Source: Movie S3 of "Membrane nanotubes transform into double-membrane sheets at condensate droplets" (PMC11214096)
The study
The authors use cell-free giant unilamellar vesicles (GUVs; main lipid mixture DOPC:DPPC:cholesterol, liquid-disordered, no proteins) filled with a dextran/PEG polymer solution. Raising the outside osmolarity with sucrose draws water out (deflation). The interior then separates into a PEG-rich and a dextran-rich liquid, and excess membrane is stored as thin nanotubes inside the vesicle, which can adhere to the liquid-liquid interface. They study the shapes of these internal membranes.

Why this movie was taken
To follow internal membrane at the interface of one vesicle over time. Single panel, confocal xy section; the only signal is the membrane dye ATTO-647N-DOPE (black-red-yellow-white colour scale, brighter means more dye signal). The polymer liquids are unlabelled. The large ring is the outer vesicle membrane. The interface is curved, so structures on it may be only partly in the plane. The movie covers about 110 s, played much faster than real time; no clock is printed. Scale bar 5 µm. The exact osmolarity of this vesicle is not stated.

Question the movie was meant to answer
Does the shape of the membrane structures inside the vesicle change over time, and if so how and where?

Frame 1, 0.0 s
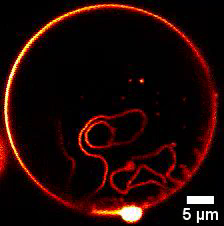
The vesicle is a protein-free membrane bag just under 40 µm across that has lost water to its surroundings, leaving it with more membrane than its outer surface needs. In related polymer-filled vesicles, PEG adsorbs differently on the two membrane faces and gives the bilayer a preferred curvature, so the surplus is stored as inward nanotubes, which adhere to the PEG-rich/dextran-rich interface when the membrane is partially wetted (PMC6465328). The movie tests whether membrane stored this way keeps its shape or reorganises, for example by tubes widening or flattening into double-membrane sheets.

At the start, the outer membrane is smooth and round, while much internal membrane occupies the lower half as long, curving contours, including a nested loop and an angular network near the vesicle wall. Their continuity over many micrometres in one optical section suggests that the interface, itself unlabelled, holds them, since free tubes would soon wander out of plane; the scattered dots above are probably tubes crossing it. The loops enclose dark areas, so no broad sheet spans them, but one corner of the network carries a filled patch nearly 2 µm across, which could be a small sheet already present or a tangle of tubes. A thin line could be either a tube or a sheet cut edge-on. A very bright mass at the lower wall is probably accumulated membrane, a possible reservoir.

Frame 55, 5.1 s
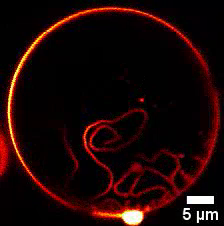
The stored membrane is bending and sliding without visibly changing form, as expected of slack, flexible tubes held at a fluid interface. The inner loop, nearly round at first, narrows to a teardrop and by the end looks like an inward hook, so the earlier "nested loop" is better read as a coil, whose tip is either a free end or dips out of the section.

The long neighbouring strand swings against the lower network, meets it for a second or two, then separates. Their membranes therefore did not fuse or stick lastingly there. The network's upper strand grows wavier, while most of the dots above fade and the brightest moves about 3 µm toward the coil, probably as a tube's crossing point shifts through the section.

Thermal motion, perhaps aided by slow flow, could drive all this. The contours stay thin and their enclosed areas dark, so no tube has visibly broadened into a sheet yet.

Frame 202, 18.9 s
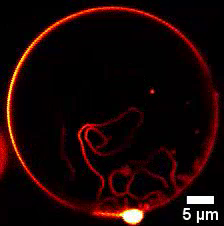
The stored membrane keeps fluctuating as flexible tubes and still shows no lasting change of type. The coil survives the whole interval. Its two neighbouring turns nearly touch, spread apart, then crowd together again at the bend without merging, so close contact alone does not fuse these bilayers. Its far side dims, partly recovers and dims again, more like a tube tilting out of the section on a curved interface than membrane being lost. The bright dot now moves about 2.5 µm away from the coil, reversing its earlier path, which fits a wandering tube crossing better than steady transport.

In the lower network, the strand reaching toward the vesicle wall loses its visible connection within about 2 s and later changes reach and curvature, probably by leaving focus, though detachment is possible. The neighbouring loop rounds up around a dark centre. A broader patch at its corner persists while the strands move; it could be a tube tangle or a small sheet, which this section cannot distinguish.

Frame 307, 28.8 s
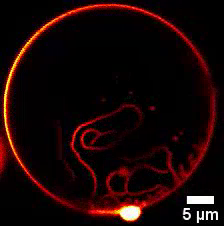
The stored membrane is still behaving as flexible tubing, but its connectivity now looks more complex than a single coil. The two crowded turns separate by about 24 s and stay apart, so the bilayers had neither fused nor stuck lastingly at the bend. Inside the coil, one strand runs outward and another crosses the enclosed space, meeting in a Y that persists from about 22 s while the loop around it shrinks. The earlier hook with a simple tip therefore no longer fits well: this may be a three-way tube junction, a sharp fold or two overlapping tubes.

In the lower network, the upper strand meets the lower one at 20–22 s, closing a loop, then lets go and by 25.5 s reaches the wall-side strand. Such partner switching suggests reversible contact or overlap rather than fusion. The small loop briefly buckles and recovers. Its corner patch keeps roughly its size, so if it is a small sheet, it is not visibly spreading.

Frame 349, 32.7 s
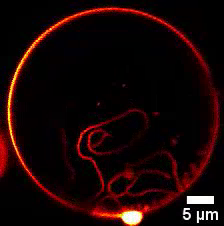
The stored membrane still behaves as flexible tubing, with no visible conversion to sheets. The whole vesicle drifts by about 1 µm with its contents, so only movement beyond this is reorganisation. Against that drift, the coil's outer strand bends more sharply below the inner turn by the end, while the gap between the turns hardly changes. The Y inside survives as its outward arm shortens; its persistence makes a chance overlap less likely, though a fold that partly leaves the section remains possible.

In the lower network, the upper strand's far end no longer clearly meets the wall-side strand, again pointing to reversible contact. From about 30 s the longer strand above it appears to reach the corner patch, making that patch more like a meeting point of tubes than a growing sheet. The small loop slants but keeps its dark centre. Short inward stubs persist along the nearby wall, probably tubes attached there and only partly in the section.

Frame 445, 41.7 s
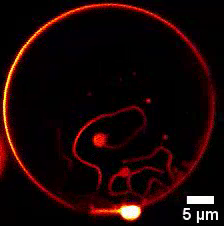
The stored membrane is now changing form: a tube is apparently converting into a flat double-membrane sheet near, but not quite at, the coil's inner end. By about 34 s a small filled patch appears at the Y, with one arm still running to the inner turn and a short strand, probably the tube's end, still lying inside the turn. The patch takes in the short strand by about 36 s and then the inner turn, growing steadily into a round disc about 2.5 µm across joined only by the turn's outer part. This suggests that lipid flows from tube into sheet. Counted as two bilayers, the disc gains roughly 1 µm² per second over the last 5 s. A hollow bud this wide should show a dark centre, so a sheet lying along the interface fits better, though a dense tangle is not excluded.

Flattening probably gains adhesion area on the interface at the cost of a strongly curved rim. That rim costs less per area as the disc enlarges, and line tension would keep it round. The Y is therefore better read as the site where the sheet began.

Elsewhere tubes keep fluctuating: the outer strand sharpens, then relaxes into a smooth arc. The lower corner patch keeps its size of nearly 2 µm and brightens late, so a second small sheet is plausible.

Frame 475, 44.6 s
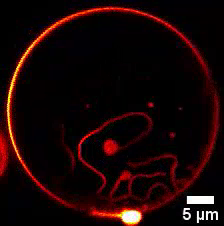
The sheet near the coil's inner end keeps taking up tube at the rate it had already reached. The disc stays round and filled and widens from about 2.5 to 2.8 µm. Counted as two bilayers this is a gain of about 1 µm² per second, as before; the diameter rises more slowly only because the disc is larger. The whole vesicle drifts by about 1 µm. Beyond that drift, the disc moves roughly another 1.5 µm along its remaining tube toward the coil's far bend, and the tube between them loses its sag and shortens by a few micrometres. This fits tube membrane being drawn into the disc, although straightening or tilting out of the section could account for part of the shortening. The disc's steady outline while its tube swings argues against a loose tangle, and its roundness fits line tension at the rim.

Elsewhere the membrane remains tubular. The outer strand buckles, then straightens into an angular bend, and the lower loop is pulled from rounded to nearly triangular. Its corner patch keeps its size, so a second sheet there remains unproven. A faint strand beside the coil becomes more continuous, probably by coming into focus.

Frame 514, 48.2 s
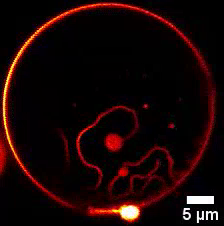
The sheet keeps growing at the expense of its tube, without a pause. The disc widens steadily from about 2.8 to 3.2 µm and stays round and evenly filled; counted as two bilayers it gains about 4 µm², still close to 1 µm² per second. After allowing for the vesicle's drift of a little over 1 µm, the disc moves toward the coil's far bend while that bend pulls in by nearly 2 µm, mostly after 47 s. The coil's tube shortens by about 4 µm even as the bend becomes more rounded. Straightening alone would not do this, which strengthens the case for lipid flowing from tube into sheet, although some tube may have tilted out of the section.

The lower corner patch now looks like a second, smaller sheet. It stands out as a compact, round disc just under 2 µm across, no larger than before, and it is evenly filled and about as bright as the large disc, as another double membrane would be. It ends in line with the long upper strand but loses its visible link to the neighbouring loop; contact and focus changes could explain either. The remaining network tubes still bend and overlap.

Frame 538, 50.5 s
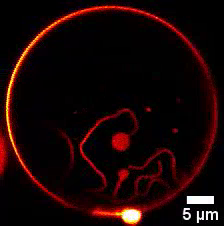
The sheet is still drawing in its tube and still widening, from about 3.2 to 3.4 µm. It stays round and filled, and beyond the vesicle's drift it moves roughly another 1 µm toward the coil's far bend. The joining tube shortens to a stub, while the bend narrows and pulls in slightly; in all the coil's tube loses about 3 µm. The sheet gains roughly 2 µm² counted as two bilayers, perhaps a little more slowly than before, though its slight dimming makes a small change in pace uncertain. Tilting of some tube out of the section could also contribute to the shortening.

The coil's outer strand loses its lower waviness and becomes nearly straight on either side of a sharp bend. Loss of slack to the sheet is possible, but simple tension should also smooth that bend unless something pins it, so fluctuation remains plausible.

The lower patch keeps its size of just under 2 µm but tapers into a straightened tube by the end. That supports a small sheet continuous with a tube, while its contact with the upper strand now looks marginal.

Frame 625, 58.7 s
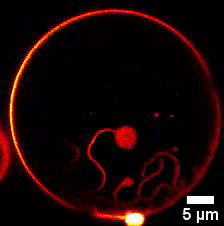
The sheet grows steadily and is consuming the coil that feeds it. The disc widens from about 3.4 to 4.2 µm while staying round and evenly filled, and the far bend is drawn in until the tube enters the disc directly from the side. The visible tube shortens by roughly 10 µm, at about 1.3 µm per second. The added sheet, counted as two bilayers, is about 9–10 µm², which that length could supply if the tube were some 0.25–0.3 µm wide. This rough match supports direct conversion, although some tube may have left the section. The pace of membrane uptake, a little over 1 µm² per second, is close to what it was when the disc was half this size.

The outer strand's sharp bend relaxes into a smooth S, so it was not permanently pinned, and loss of slack to the sheet becomes more likely.

The smaller lower sheet stays just under 2 µm at the tip of a tube that curls into a hook, so it is not visibly feeding on it. The upper strand's end pulls away from it early, making their contact reversible, then folds down toward the inner strand. The rest of the network remains tubular.

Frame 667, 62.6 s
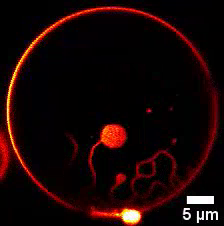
The sheet keeps growing and has now drawn in most of the coil's visible tube. The disc widens from about 4.2 to 4.6 µm, staying round, and moves nearly 2 µm beyond the vesicle's drift toward the tube's remaining bend. The tube's S-curve flattens as its visible length falls by about 6 µm. Conversion at the earlier estimated tube width would explain most of the 5–6 µm² of added sheet membrane, although the tube's lower end also leaves the section. The disc brightens evenly over the last 2 s while the smaller sheet does not, so neither the dye nor the illumination has changed; more of the disc probably lies in focus, since its rim stays sharp and round.

The smaller sheet holds just under 2 µm. Its tube curves round to meet the network's inner strand at about 60 s, so the two may be continuous, but that link later fades.

The network's upper strand first reaches outward with an apparent free end, then folds onto the inner strand and closes a four-sided loop with a dark centre. Contact or overlap suffices to explain this, and no sheet forms there.

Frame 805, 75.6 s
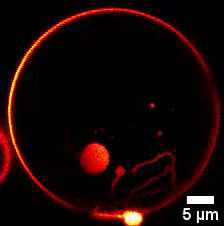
The large sheet has drawn in the last of its visible tube and keeps growing, from about 4.6 to 5.6 µm across. It travels some 5 µm beyond the vesicle's drift, down the tube's path, as that tube straightens, shrinks to a stub by 69 s and is gone by about 73 s. Around 67 s the disc is briefly drawn out toward the tube, then rounds up, as rim tension would produce. At the earlier estimated tube width, the lost 8 µm or so supplies only about half the added membrane, so the rest probably comes from tube below the section. The disc's side toward the vanished tube dims late, probably as it tilts along the curved interface; a hidden connection may remain.

The smaller sheet does not grow despite keeping its tube. The upper strand's end touches it near 69 s, then withdraws, while the four-sided loop opens into two separate strands. Both contacts were therefore reversible, without lasting fusion.

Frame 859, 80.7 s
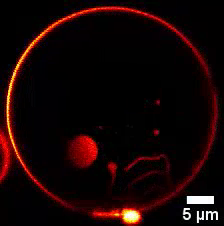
The large sheet persists and probably still gains a little membrane, though no feeding tube is visible. Along its in-focus direction it widens slightly, from about 5.6 to 6 µm, with a smooth rim there. Supply from a tube outside the section remains likely, although changing tilt could also alter its apparent size.

The sheet glides steadily about 2 µm beyond the vesicle's drift, toward the near wall and its already dim side. That side fades further and the whole disc becomes duller, as expected if it slides along a curved interface and tilts partly out of focus rather than losing membrane. The small sheet and the upper strand's end shift the same way by about 1 µm, so shared flow along the interface may contribute alongside any pull from a hidden tube.

The small sheet still does not grow. Its tube briefly hooks toward the network around 77–78 s, then straightens, leaving the sheet teardrop-shaped. The network strands bend, but remain tubular.

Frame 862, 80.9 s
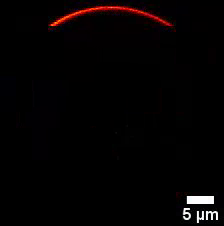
Nothing in this interval shows the vesicle or its stored membrane changing. Only the top of the outer membrane is recorded, still smooth and essentially where it was a fraction of a second earlier. The signal ends along a straight horizontal cut, including where the membrane should continue on both sides, so the scan almost certainly stopped partway through the frame. Rupture, dye bleaching or collapse of the sheet would not erase everything below one straight line while leaving the membrane above it intact.

The sheets and tubes lie in the unscanned part, so this frame says nothing about them. Their last reliable state is the one at 80.7 s: one large disc about 6 µm across and partly tilted out of focus, a small sheet still on its tube, and neighbouring strands that remain tubular. Whether the large sheet has stopped growing or would take up more tube cannot be judged from here.

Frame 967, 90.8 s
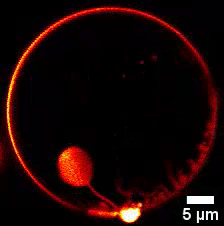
The large sheet is drawing in a tube that now visibly runs from its rim to the bright membrane mass at the wall. The tube first leaves the sheet's side facing the near wall and loops round; as it tightens, its attachment swings along the rim to the side facing the mass, and the tube shortens steadily from roughly 20 to 7 µm. The sheet is pulled about 3 µm closer to the mass. It grows from about 6.1 × 6.7 to 6.4 × 7.4 µm, roughly 11 µm² over two bilayers. The lost tube could supply all of that at a width of about 0.25 µm, which supports direct conversion, and the pace, about 1.1 µm² per second, matches the growth before the break. The sheet ends slightly elongated, perhaps from tension in the tube or from tilt.

The interrupted scan probably marks a break between recordings: the sheet reappears larger, displaced, and with its previously dim wall-facing side now in focus, so time or focus was probably skipped. If this is the same sheet, as its size suggests, the suspected hidden connection was real. The small sheet and most of the network are no longer visible; whether they were absorbed or lie out of section is unknown. The mass is too bright to show whether it is being depleted. Short tubes along the neighbouring wall remain tubular.

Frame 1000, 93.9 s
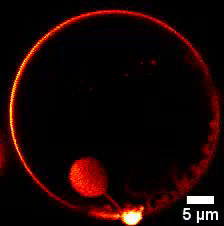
The large sheet is still being reeled toward the membrane mass at the wall along its tube, which shortens steadily from about 6.5 to 4 µm. After allowing for about 0.6 µm of vesicle drift, the sheet moves some 2.5 µm, close to the length of tube lost. The tube loses its slight bend early and stays straight, as expected if adhesion of new sheet area to the interface pulls on a tube anchored at the mass.

The sheet becomes a little less elongated, from about 6.4 × 7.4 to 6.6 × 7.6 µm, as rim tension or a change of tilt could explain. If the widening is real, it adds about 4 µm² over two bilayers, while the lost tube at 0.25 µm wide holds only about 2 µm². The difference corresponds to a change in diameter of about 0.1 µm, too small to settle here, so a contribution drawn through the tube from the mass is possible but not shown; the mass's saturated signal reveals no depletion. The sheet's duller side suggests it remains tilted. Tubes along the neighbouring wall blur but show no conversion to sheets.

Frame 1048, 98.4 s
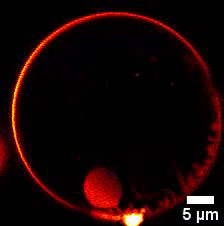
The large sheet has been reeled almost to the membrane mass at the wall, nearly using up its visible tube. The tube stays straight and shortens steadily from about 4 to 1 µm while the sheet moves nearly 3 µm beyond the vesicle's drift. This near-equality again fits a tube anchored at the mass and taken up at the sheet's rim.

The sheet measures about 6.8 × 7.5 µm, so growth is at most slight. At the earlier estimated tube width, the lost tube would widen a sheet this size by only about 0.1 µm, so this does not argue against conversion, but it shows no large extra supply from the mass either.

The sheet's rim tapers where the tube joins, probably because tube tension locally opposes rim tension. Its side away from the wall dims, as expected if it tilts along the curved interface. The sheet has not visibly merged with the mass, and the neighbouring wall's short tubes sharpen but remain tubular.

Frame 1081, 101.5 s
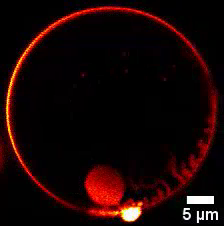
The large sheet has reached the edge of the membrane mass and used up nearly all of its visible tube, so reeling-in is slowing for lack of distance. After allowing for about 1.2 µm of vesicle drift, the sheet moves only about another 1 µm toward the mass. The last stub can no longer be separated from the mass's glare, so direct contact, merging or a very short remaining neck cannot be told apart. A dark gap still separates most of the sheet's rim from the wall.

The sheet stays slightly elongated, about 6.9 × 7.8 µm at the end, and does not clearly gain area. Its tapered corner shortens but has not yet given way to a full circle, so tilt or a remaining pull may still shape it, and it gives no sign that the mass is rapidly supplying membrane.

Along the neighbouring wall, short tubes stay tubular. A faint curved strand there becomes more continuous, probably by coming into focus, and shows no broadening into a sheet.

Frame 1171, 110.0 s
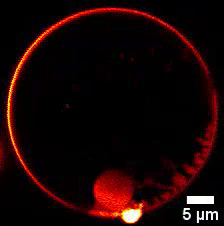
The large sheet finishes its approach to the membrane mass and stalls there, its visible tube used up. Beyond the vesicle's drift it moves about another 1.5 µm, mostly by 105 s, then holds its place against the mass. This supports the earlier reading that reeling-in was running out of tube, and suggests the mass acts as a fixed anchor.

The sheet ends nearly circular and about 7.3 µm across, no larger than before, so the mass is not visibly feeding it. The round outline fits rim tension no longer opposed by a pulling tube. Its duller side away from the wall probably still tilts out of focus. Glare hides whether the sheet has merged with the mass or keeps a short neck.

A curved tube between the sheet and the neighbouring wall sharpens around 103–104 s, then fades, probably through focus. The wall's short tubes blur and look thicker by the end, but none becomes a clear sheet. Conversion thus remains local: most stored membrane that can still be seen away from the large sheet and the mass is tubular.

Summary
This protein-free vesicle has lost water and stores surplus membrane as internal nanotubes, apparently held at the PEG-rich/dextran-rich interface. Until about 33 s the tubes only bend, slide and touch reversibly. At about 34 s one tube, at a Y near a coil's inner end, begins converting into a flat double-membrane sheet, taking in the short end segment first. The sheet probably gains adhesion area at the cost of a curved rim, whose tension keeps it round. Drawing in its tube, it widens to about 2.5 µm by 41.7 s, 4.2 µm by 58.7 s and 5.5 µm by 75.6 s, gaining membrane at a nearly constant 1 µm² per second. The scan breaks off near 80.9 s, probably ending one recording. Afterwards a sheet about 6.4 µm across, probably the same one, takes up a tube leading to the bright membrane mass at the wall at the same pace. Growth levels off at about 7.3 µm as the tube runs out, and the sheet stalls against the mass by about 105 s. A smaller patch, clearest as a sheet from 48 s but present from the start, never grows beyond 2 µm. The short tubes along the wall never clearly convert.

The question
Yes: internal membrane changes from tube to sheet over time, locally, starting near a tube's inner end. The movie answers this clearly for shape. Compare 0.0 s, with dark-centred loops, with 41.7 s and 58.7 s, where a filled round disc enlarges as its attached tube shortens; 90.8 s and 110.0 s show the later sheet with its tube, then without it. How is answered partly. From 44.6 to 66.4 s about 27 µm of tube is lost and 26 µm² of double sheet gained, supporting lipid flow from tube into sheet. A plain tube would then be about 0.3 µm wide, an upper limit if hidden tube also fed the sheet. Related liquid-disordered vesicles have tubes too thin to resolve, with a preferred curvature near 8 per µm (PMC6465328), implying cylinders about 0.13 µm or beads about 0.25 µm wide. The unlabelled interface, the missing third dimension and the break at 80.9 s leave adhesion and continuity unproven.

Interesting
1. The two sheets differ: one grows while the smaller stays under 2 µm despite keeping its tube and being, for a time, equally bright. Its tube may be under more tension, or its adhesion weaker. In another movie of this study (S4), what looks like the same vesicle runs the other way, a large sheet shrinking into a coil while a small patch remains, so the balance is probably close. Moderately sure of the difference, unsure of the cause. Test by pulling tubes with optical tweezers and imaging many sheets in 3D.

2. Uptake hardly depends on sheet size: the coil's tube is consumed at about 1.3 µm/s between 43 and 60 s, and the later tube at a similar speed, falling to roughly 0.7 µm/s near the mass. A constant adhesion gain per length of tube, limited by drag, would explain this. Fairly sure of the rates, though interfacial flow may add to the movement. Test with tracer beads, varied polymer viscosity and labelled polymers.

3. Tubes touch repeatedly, yet visible contacts release without lasting fusion, and conversion starts at a persistent Y. A junction or fold may lower the barrier to sheet formation; in movie S2 of this study a sheet likewise starts just behind a tube's tip, without a visible Y, so a junction is not required. Confident about the releases, but the Y is a single case and could be a chance overlap. Test with super-resolution imaging of many starting sites, or by building junctions with tweezers, and use two-colour membranes to check for lipid mixing.

